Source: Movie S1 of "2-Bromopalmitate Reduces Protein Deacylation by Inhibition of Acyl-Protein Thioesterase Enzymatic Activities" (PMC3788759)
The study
S-acylation attaches a fatty acid to cysteines and is reversible; acyltransferases add it and thioesterases remove it. 2-BP is widely used to block the adding step. The authors test how it affects the whole acylation/deacylation cycle, in living cells and with purified enzymes.

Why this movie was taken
It follows a reporter over time at several drug doses. CHO-K1 cells express N13GAP-43(C3S)-YFP (green), the acylation motif of GAP-43 with one cysteine mutated, so that a single acylation is needed for membrane binding. At steady state it is found in the cytosol, at the trans Golgi network (TGN) and at the plasma membrane. Four panels, left to right: Control (DMSO vehicle), 25, 50 and 150 µM 2-BP. Cycloheximide (blocks new protein synthesis) and protein degradation inhibitors are present; cells are at 20°C to limit vesicle traffic. Live confocal, 1 frame/min, printed clock 0 to 19 min after treatment. No scale bar.

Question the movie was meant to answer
Does the distribution of the reporter within the cell change over time, and does this differ between vehicle and the three doses?

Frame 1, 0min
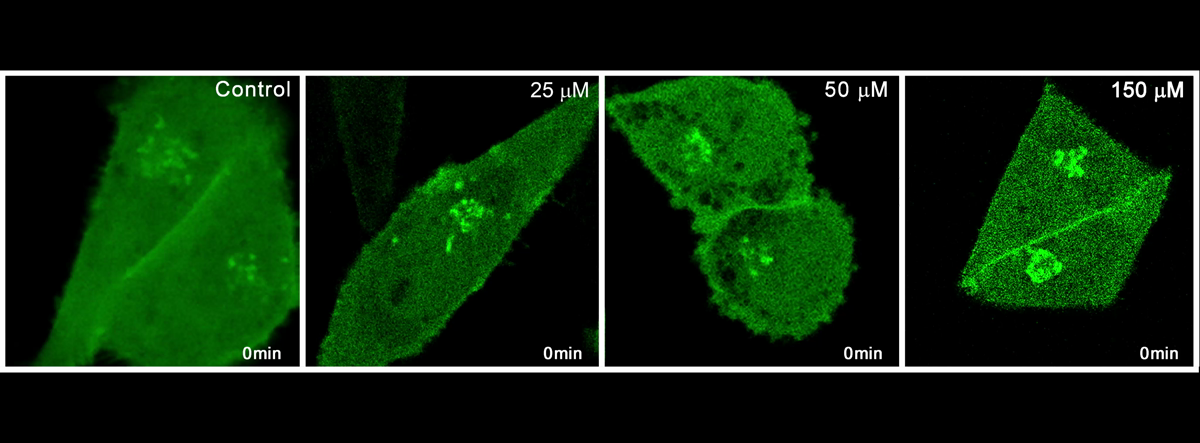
The CHO-K1 cells hold the GAP-43 reporter in a balance between soluble and membrane-bound states. With one acylatable cysteine left, each molecule is either acylated and anchored, or deacylated and free to diffuse. In the usual model, acyltransferases, probably on Golgi membranes, trap cytosolic molecules, vesicles carry some from the TGN to the plasma membrane, and thioesterases strip the fatty acid and return them to the cytosol. Here cycloheximide and degradation inhibitors hold the total reporter roughly constant, and 20°C slows TGN exit, so the TGN pool should mainly report acylation against deacylation. If 2-BP blocks only acylation, that pool should drain into the cytosol at a rate set by the thioesterases; if deacylation is also impaired, it should persist.

At 0 min the drug has had little time to act, and all four conditions show the steady-state pattern. The TGN stands out as perinuclear clusters, ring-like in one 150 µM cell, above a diffuse soluble pool. Plasma membrane reporter is clearest where neighbouring cells touch, since two membranes lie side by side there. The 50 µM cells already have ruffled or blebbed edges and reporter-free, vacuole-like spaces, probably not a drug effect this early. Baseline signal differs between panels, so each cell is best judged against its own start.

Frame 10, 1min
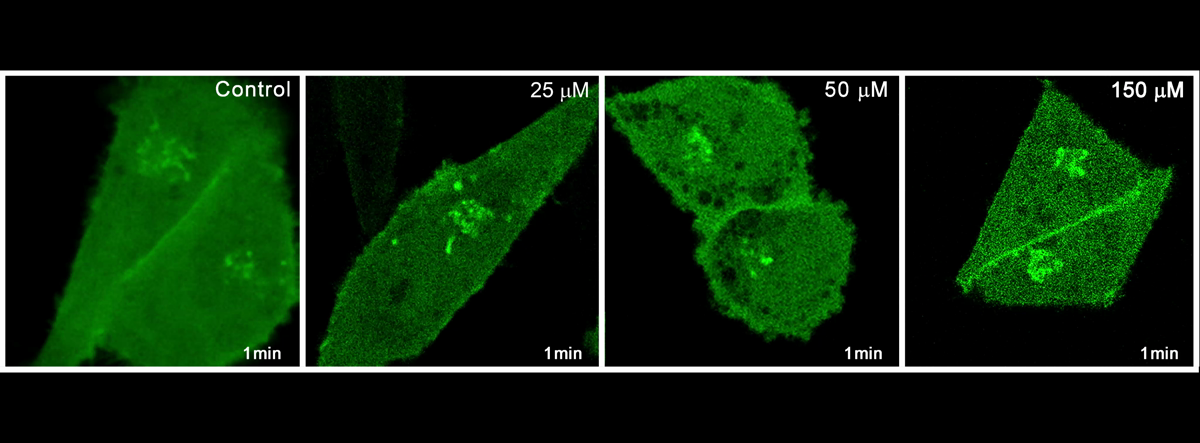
The TGN pool may have begun to shrink in the 150 µM cells, while the other conditions stay close to their starting balance. At 150 µM both TGN clusters look thinner and about a fifth lower in contrast, and the ring in the lower cell is now patchy with gaps. The contact between these cells still carries a clear reporter line and the cytosol has not dimmed, so bleaching is an unlikely cause. If this is real loss, thioesterases are probably still releasing reporter at the TGN while re-acylation falters. One minute is short for 2-BP to enter and act, however, and the cell corners also shifted, so a change of focal plane or Golgi movement could produce the same look; a continued decline would settle it.

Control and 25 µM cells keep their TGN clusters, as expected if acylation and deacylation still match. The 50 µM cells also retain theirs, and their contact and reporter-free, vacuole-like spaces look much as they did at the start.

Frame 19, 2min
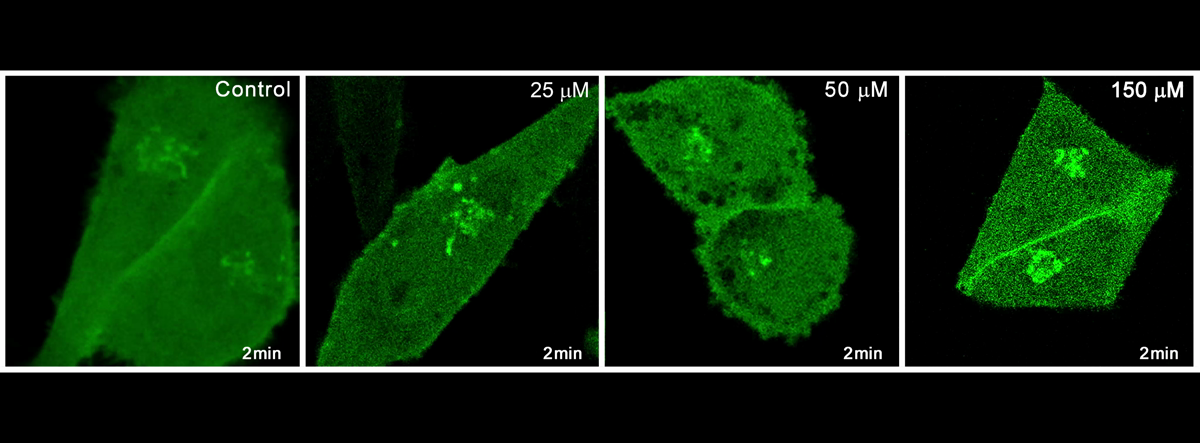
The 150 µM cells still hold their acylated reporter at the TGN. Neither cluster has lost contrast since 1 min, and the lower one has closed back into a ring. The thinning noted at 1 min was therefore probably Golgi movement or a change of focal plane, at least in part, because draining by thioesterases should have continued. The contact between these cells has also bent and spread at one end, which fits a small shift in cell shape or focus.

Control cells keep their TGN pools with little change. The 25 and 50 µM pools are now roughly a fifth weaker against the cytosol than at the start. At 50 µM the vacuole-like spaces and the contact have not changed with them, so a different optical slice does not obviously explain the fall. Two minutes of small change could be the first net deacylation or ordinary Golgi remodelling, and no dose yet shows a convincing shift from TGN to cytosol.

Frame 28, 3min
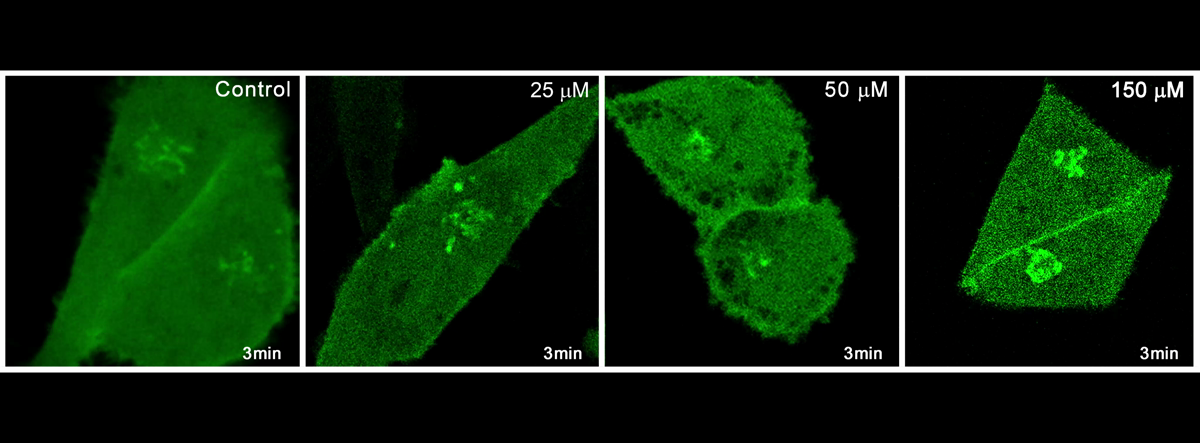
The 25 and 50 µM cells appear to be losing acylated reporter from the TGN, while the vehicle cells hold theirs. At 25 µM the central cluster has lost about a third of its starting contrast against the cytosol, and both 50 µM pools about a quarter, in small steps from minute to minute as expected if thioesterases release reporter faster than it is re-acylated. The 50 µM cells' vacuole-like spaces and contact look as before, so a shifted slice is a weaker explanation. The loss at 25 µM is not yet uniform: the elongated TGN element below the central cluster looks more broken up but is as bright as at the start, probably from Golgi remodelling.

The 150 µM panel cannot be read at this time. It is the same image as the one shown at 0 min, noise included, so its strong cluster, closed ring and contact say nothing about what three minutes of drug have done, and one of the two images carries the wrong time.

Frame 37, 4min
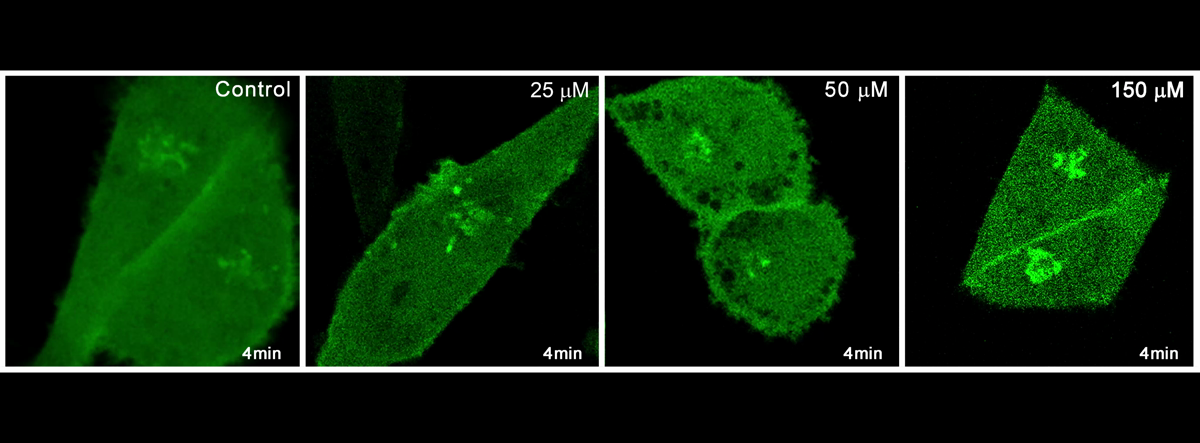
The acylated reporter goes on draining from the TGN at 25 and 50 µM but not visibly at 150 µM. The 25 µM central cluster is down to about 60% of its starting contrast, and the lower 50 µM cell's TGN has thinned to a few small spots while its vacuole-like spaces stay the same, so focus is not needed to explain it. Release by thioesterases without enough re-acylation would do this. At 25 µM the elongated element is distinct again beneath the cluster and only slightly dimmer, so its apparent break-up at 3 min was probably Golgi remodelling or movement through the optical slice.

At 150 µM the lower cell keeps its ring and the upper cell its cluster, both close to their strongest. Many of their brightest pixels are at the top of the display range, which could hide a small loss, but the dimmer parts of the clusters have not faded either. The contact there still carries reporter. The 25 µM margin beside the TGN has ruffled, showing that the cortex is active at 20°C. Control clusters persist.

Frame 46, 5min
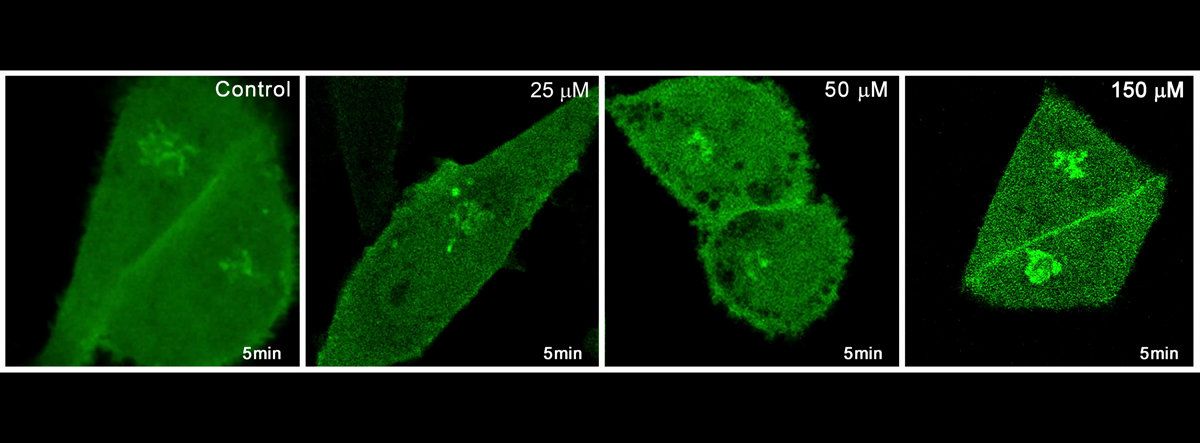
The 25 µM cell has lost about half of the acylated reporter contrast at its central TGN: the patches are fainter and more net-like against the cytosol, and the elongated element below has now begun to dim too. The fall has come over several minutes and now spans separate TGN elements, as expected of thioesterases draining membrane that is no longer re-acylated. One compact spot near the cell edge stays as bright as at the start, so some membrane is spared. The ruffle beside it has flattened into a smoother margin.

At 50 µM both TGN pools are also weaker, at somewhat over half of their starting contrast, while the vacuole-like spaces keep their depth and outline, so a change of slice explains this poorly. The 150 µM cells keep a strong cluster and ring, and their contact line is straighter and still marked by reporter, so loss does not rise with dose so far. Control clusters look crisper, probably from refocusing.

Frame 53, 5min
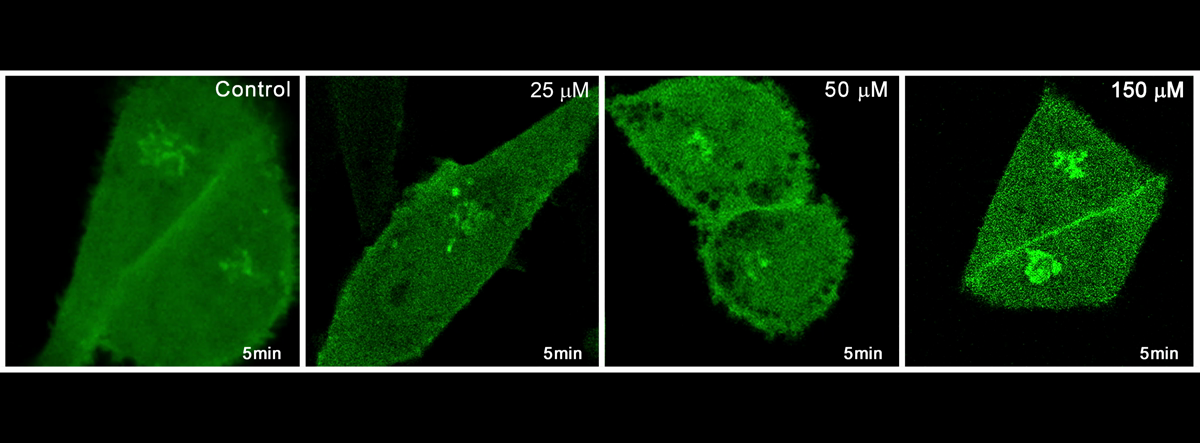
The reporter shows no change at any dose. The clock still reads 5 min and every cell outline and TGN element is the same, so this is almost certainly the same time point held on screen. It therefore says nothing about whether the acylated pool is stable, and it neither supports nor weakens the decline at 25 and 50 µM.

At this time point, the 25 µM cell still has anchored reporter in its faint, net-like central TGN cluster, in the compact spot near the cell edge and in the short element below. The 150 µM cells keep a dense cluster and ring along with a marked contact. Deacylation has thus not emptied the TGN at any dose, and the next minute has to show whether the 25 and 50 µM pools keep falling, as net deacylation would predict, or recover, as movement through the optical slice would allow.

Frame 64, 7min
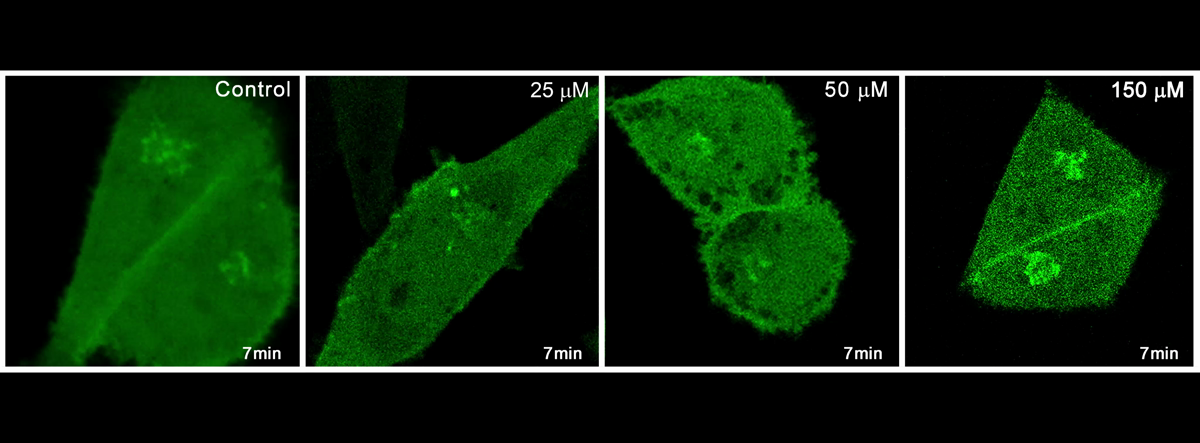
The 25 µM cell continues to lose acylated reporter from its TGN, which strengthens net deacylation. Its central cluster keeps falling at 6 and 7 min to about a quarter of its starting contrast, and the short element below has shrunk to a small, dim spot. The compact spot near the cell edge persists unchanged, so that membrane holds its acylated reporter longer.

At 150 µM, both pools show their first fall since 5 min: by 7 min the upper cluster is slightly thinner and both are about a quarter below their strongest, though still well above the cytosol. The highest dose is therefore not draining the TGN fastest; one possibility is that 2-BP also slows deacylation. The contact line fades into a broad haze at one end by 6 min, probably because the membranes tilt, as at 2 min.

The 50 µM TGN pools have dropped to less than half or about half of their starting contrast, with the contact and vacuole-like spaces unchanged, so loss is likelier than a focus shift. Control clusters persist.

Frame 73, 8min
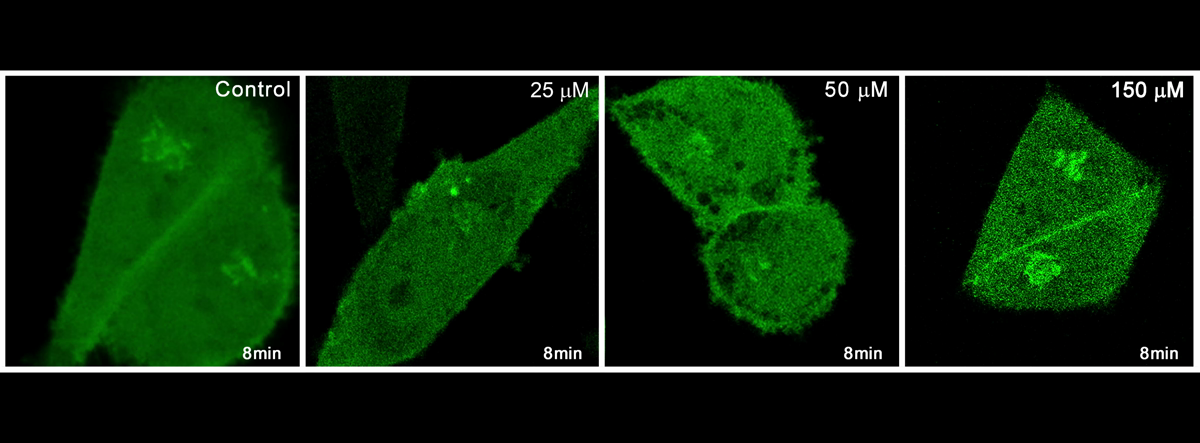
The 150 µM cells still hold acylated reporter at the TGN, but the pools are a little weaker again, at two thirds to three quarters of their strongest: the upper cluster has thinned into more separate lobes and the lower ring is patchier. This is the second minute of decline, so modest net deacylation is plausible. The contact has straightened and the nearby cell corner has changed shape, so some of it may be movement. The contact still carries a clear reporter line.

The 25 µM cell's central cluster is nearly gone, and a small spot on its far flank has faded along with it. The compact spot near the TGN keeps about three times the cytosolic signal, and a smaller neighbour, already present at 0 min, is brighter now. Retention is therefore a property of particular membranes. The free margin's reporter rim is also fainter than at the start, which suggests that plasma membrane reporter is being released too, although the margin is ruffling again.

At 50 µM, the TGN keeps falling while the vacuole-like spaces stay in view. Control clusters persist, so their balance appears steady.

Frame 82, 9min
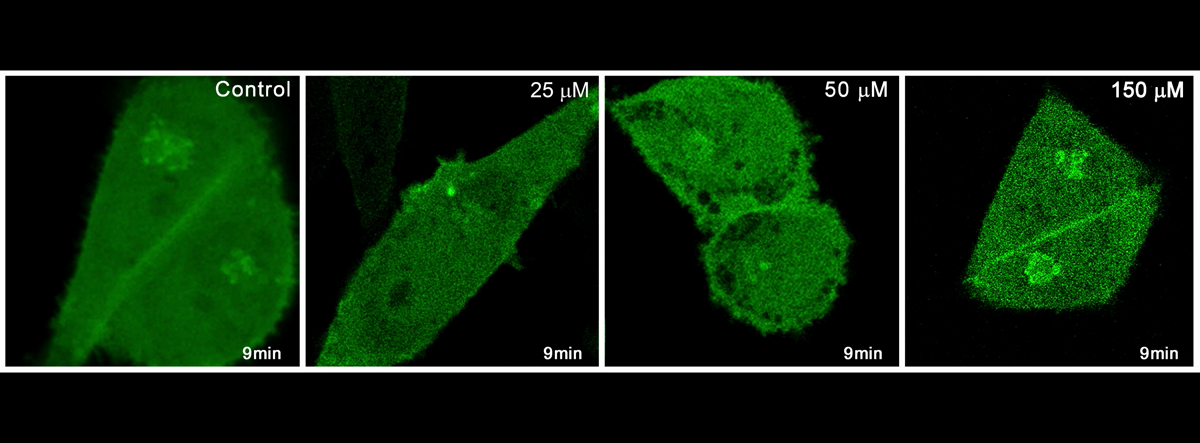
The 25 µM cell has now lost nearly all visible contrast in its central TGN cluster, completing a steady decline over most of the movie so far and making net deacylation the strongest reading. Its cytosol looks more uniform, as expected if released reporter diffuses away. One compact spot stays bright, with a fainter neighbour beside it, so some membrane still holds reporter.

At 50 µM, both pools are down to about a third of their starting contrast, the lower to a small spot and the upper to a faint patch, passing half at roughly 6 min. The vacuole-like spaces and contact have stayed in view throughout, so focus is an unlikely cause. In earlier work the same reporter left the TGN of CHO-K1 cells with a half-life of 6 min at 50 µM 2-BP, while a TGN marker stayed put (PMC2994833).

At 150 µM, the upper cluster has opened into thinner lobes and both pools have fallen to about 60% of their strongest. This dose is draining too, but later, perhaps because it also slows deacylation. Control clusters have rearranged without fading.

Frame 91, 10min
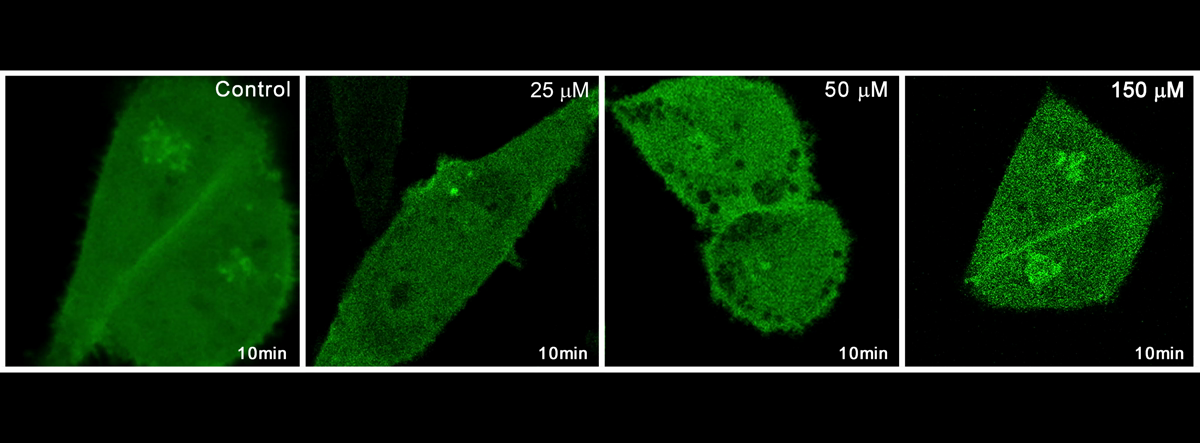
The 25 µM cell stays depleted of acylated reporter at its central TGN, where only a faint patch remains, so the loss has now lasted several minutes without recovery, as expected if thioesterase release outpaces re-acylation. Its compact spot near the edge is still about three times as bright as the cytosol, with a smaller spot beside it, although the adjacent margin has pulled in its fine projections.

At 50 µM, the TGN is down to a small spot in the lower cell and a weak patch in the upper one, about a quarter of the starting contrast. The vacuole-like spaces and the contact are in view as before, so the slice is comparable and the loss is probably real.

The 150 µM cells still show a lobed cluster and a rounded structure, but both have now lost about half of their contrast since 5-6 min. They are draining as well, some four to five minutes behind the lower doses. Slowed deacylation at the highest dose would fit, without being proven. Control clusters persist with altered outlines.

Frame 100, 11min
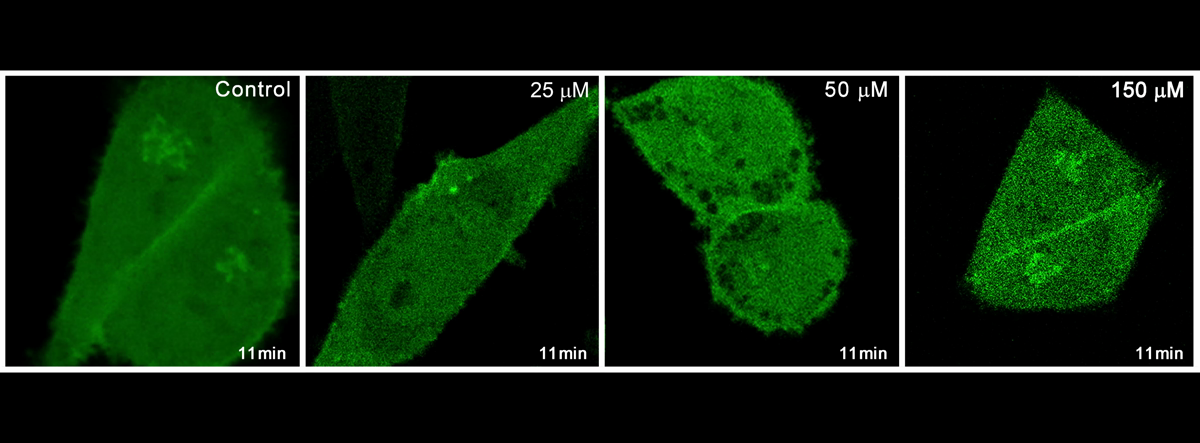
The 150 µM cells keep losing acylated reporter from the TGN. The lower pool has lost its rounded outline and become an uneven patch, the upper lobes are less sharp, and both are down to about 40% of their strongest contrast after five minutes of steady decline. That course fits continuing deacylation without enough re-acylation better than a Golgi that has moved in depth. The contact is still marked.

The 25 µM cell stays depleted at its central TGN, with no recovery. The compact spot near its edge remains bright, though very slightly less so than before, while its smaller neighbour is little changed and the margin extends fine projections again. It may be membrane that exchanges reporter more slowly, perhaps an endosome rather than TGN, though nothing here identifies it.

At 50 µM, only faint TGN patches remain, while the large vacuole-like space in the upper cell is still in view beside the contact. Control clusters reshape but persist, so acylation still replaces released reporter there.

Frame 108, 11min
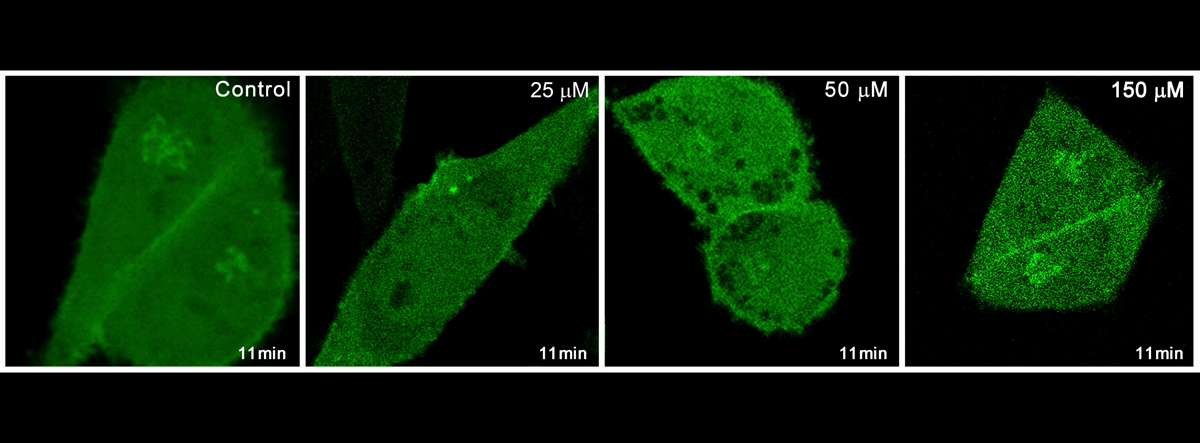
The reporter's distribution does not change at any dose. The clock still reads 11 min and every cell edge, contact and TGN element matches, so this is almost certainly the same time point held on screen. It adds no evidence on how far the remaining pools, including the one still visible at 150 µM, will drain.

The held image does show that the lower control cell also carries a small compact reporter spot, well apart from its TGN cluster. Compact reporter-bearing membranes therefore occur without 2-BP, so the bright spot in the 25 µM cell need not be a product of the drug. Both could be endosomes or detached Golgi elements, though neither is identified here. The difference is that the control cell keeps its main TGN cluster as well, while the 25 µM cell has almost lost its own.

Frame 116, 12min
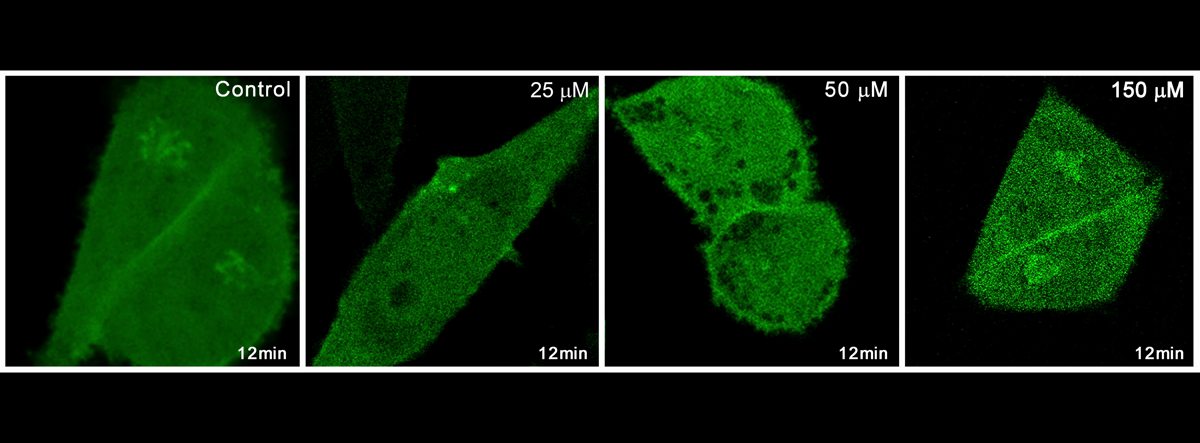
The 150 µM cells lose more acylated reporter from the TGN. The lower pool is a dim, rounded patch and the upper cluster a blurred one, each at about 30% of its strongest contrast, so neither is recovering. A further fall after several minutes in the same direction is what net deacylation predicts, and a pool of this kind should not re-form while acylation is inhibited. Their contact is a narrow line along most of its length, so the fading TGN is not simply out of focus.

The 25 µM cell remains depleted, with only a trace of contrast at its central TGN. Its compact spot persists although the adjacent margin has withdrawn its fine projections, and the smaller neighbour is dimmer, so this membrane probably exchanges reporter slowly.

At 50 µM, the vacuole-like spaces, including the large one beside the contact, stay as they were while both TGN pools are barely visible, again favouring real loss. Control clusters persist with new outlines, consistent with acylation still balancing release.

